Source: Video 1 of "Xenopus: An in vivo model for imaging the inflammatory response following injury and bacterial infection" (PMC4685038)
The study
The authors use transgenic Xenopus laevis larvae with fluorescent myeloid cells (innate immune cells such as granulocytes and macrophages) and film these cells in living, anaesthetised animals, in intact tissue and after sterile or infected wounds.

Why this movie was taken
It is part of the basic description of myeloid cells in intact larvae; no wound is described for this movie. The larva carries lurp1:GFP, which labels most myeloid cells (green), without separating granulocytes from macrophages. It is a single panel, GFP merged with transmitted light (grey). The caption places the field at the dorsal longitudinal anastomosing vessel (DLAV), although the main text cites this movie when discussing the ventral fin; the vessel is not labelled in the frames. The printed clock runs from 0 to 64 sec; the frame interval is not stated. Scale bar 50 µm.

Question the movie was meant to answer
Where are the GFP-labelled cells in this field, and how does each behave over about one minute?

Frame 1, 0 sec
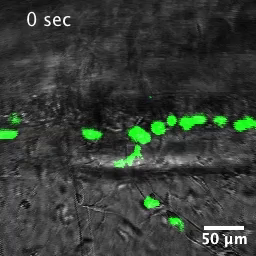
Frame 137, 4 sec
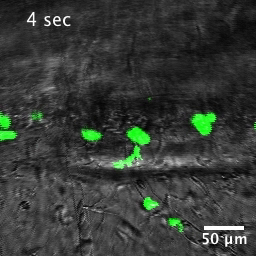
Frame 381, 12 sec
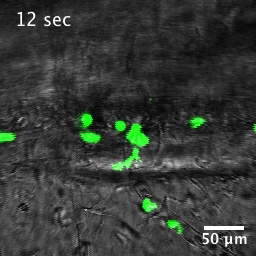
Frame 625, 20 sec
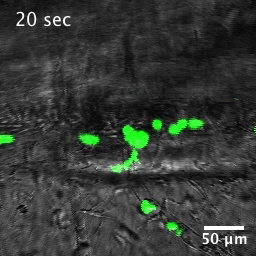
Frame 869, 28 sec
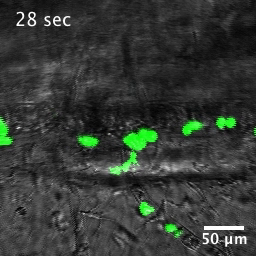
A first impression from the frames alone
The lane behaves like a broad collecting vein crossed by an arterial feeder, which could bear on the caption/text conflict (DLAV or ventral fin). Seen: a broad, slow lane receives cells from the oblique fin channel at one junction. A much faster trunk vessel crosses the lane into the fin four times (about 5, 15, 46 and 52 sec), and no labelled cell from it joins the lane. Known: intersegmental vessels in vertebrate larvae usually connect into the DLAV, so a trunk vessel that bypasses it would be unexpected. Inference: a ventral tail vein crossed by an artery to the fin and fed by a fin venule would fit the flow pattern and the main text's 'ventral fin'. The movie alone cannot decide, because neither the orientation nor the endothelium is labelled.

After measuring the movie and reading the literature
Fast small vessel bypasses a vein-like tail vessel
In one tadpole movie, all four labelled cells in a thin, probably arterial vessel pass straight across a wide vein-like vessel into the fin; the wide vessel looks slow only because white cells roll along its wall, while its blood flows at about 0.4 mm per second.

The first reader saw a broad, slow lane fed by an oblique fin channel and crossed by a fast trunk vessel that does not join it. I tested this using the GFP cells and the unlabelled blood, which flickers in transmitted light. Orientation, depth and endothelial identity cannot be tested from this movie.

The bypass is real at the level counted. 4 of 4 GFP cells descending the trunk vessel reappear in the fin; none turns into the lane. The vessel is 10-12 µm wide on both sides, and its blood is no slower below. With four cells, partial opening cannot be excluded. In the oblique channel, 2 of 2 moving cells travel to the trunk-fin border, though they merge with stationary cells before the lane; blood there flows the same way.

One part is wrong. The lane is not slow: its blood moves left to right at about 400-440 µm/s, against an average of about 310 µm/s in the crossing vessel, whose peaks may be higher. What is slow are the white cells on the lane's wall, median 12 µm/s. The reader compared rolling cells with free-flowing ones. Something was also missed: two further trunk vessels carry blood toward the lane at 66 and 38 µm/s, in both halves of the movie. No labelled cell marks where they open, and the shorter one could join the crossing vessel instead.

Blood speed in the crossing vessel is modulated at 1.19 Hz, and in the lane it is not. This suits an artery crossing a vein. Against it, the fin channel is borderline, a static fin patch has a sub-threshold rise, the fin half fails in shorter data, a simpler measure showed no shared peak, and the published stage 45 rate is about 200 beats/min. The cardiac label is tentative.

A collecting vein crossed by a fin artery is the best reading for this field (about 0.8). That it is ventral is less sure (about 0.6): the vessels seen flow in, the fin lies below as beside the PCV in Fig. 1B, and fin vessels form first ventrally; but the picture may be rotated and the authors mask the DLAV in venous blue too.

The paper contains the text/caption conflict but no flow directions in the passages read. Fin loops returning to axial vessels are known, and a 1993 study of this circulation exists that I could not read. This clarifies ordinary anatomy. An endothelial z-stack or the orientation notes would settle it.

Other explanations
1. Dorsal field, lane = DLAV acting as a drain, with a fin artery crossing it. Evidence for: the caption; Fig. 1B masks DLAV and PCV alike in blue; nothing in the pixels fixes dorsal or ventral. Evidence against: neither of 2 non-crossing trunk vessels flows out of the lane, a very small sample. About 0.4.
2. Partial opening of the crossing vessel into the lane. Evidence for: 4 of 4 straight passages gives a 95% lower bound of only about 0.47. Evidence against: width unchanged and blood no slower below the lane (320 against 301 µm/s). About 0.15.
3. Slow lane = slow blood. Evidence for: slow GFP cells. Evidence against: blood at about 400 µm/s. Rejected.
4. The 1.19 Hz signal is a scanner or playback beat. Evidence for: published heart rate differs, raised fin control, borderline fin channel. Evidence against: absent from the lane and trunk control. About 0.25.
5. Fin channels are lymphatics. Evidence for: lymph vessels also enter the fin (PMC3773334). Evidence against: dense moving blood-cell texture at 250-320 µm/s. Rejected.

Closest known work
PMC3773334 (opened), nearest: Xenopus blood vessels sprout from axial vessels into the fin, ventral first from stage 46, and turn back as closed loops. Same: fin supplied from and returning to axial vessels. Left as new: flow directions in one live field and an apparent artery bypassing the collecting vessel. It cites Rhodin and Lametschwandtner 1993, 'Circulatory pattern and structure in the tail and tail fins of Xenopus laevis tadpoles', which was not read and may already describe this.
PMC4059650 (opened): label-free flow and pulse in a stage 45 Xenopus tail artery, about 200 beats/min. Same: arterial pulse. Differs: rate; no fin circuit.
PMC6737902 (opened): zebrafish intersegmental vessels are about half arteries, half veins, and the primary ones form the DLAV. Supports the premise, in fish.
PMC4685038 (source, opened): rolling and free cells, not the circuit.

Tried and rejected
Frame-difference energy as a pulse readout: no shared 1.19 Hz peak, other peaks at 0.25-0.43 Hz. Line correlation without removing static texture: locked at zero shift. One-line kymograph in the lane: at or near null, and the left segment gave a meaningless negative peak; two-dimensional correlation worked there. Reading segment borders from averaged transmitted light to fix head and tail: too blurred, so head-tail direction is not claimed. Pulse in the fin half with half-length data: below threshold. Not run: following labelled cells from the fin channel into the lane, because they merge with stationary cells.

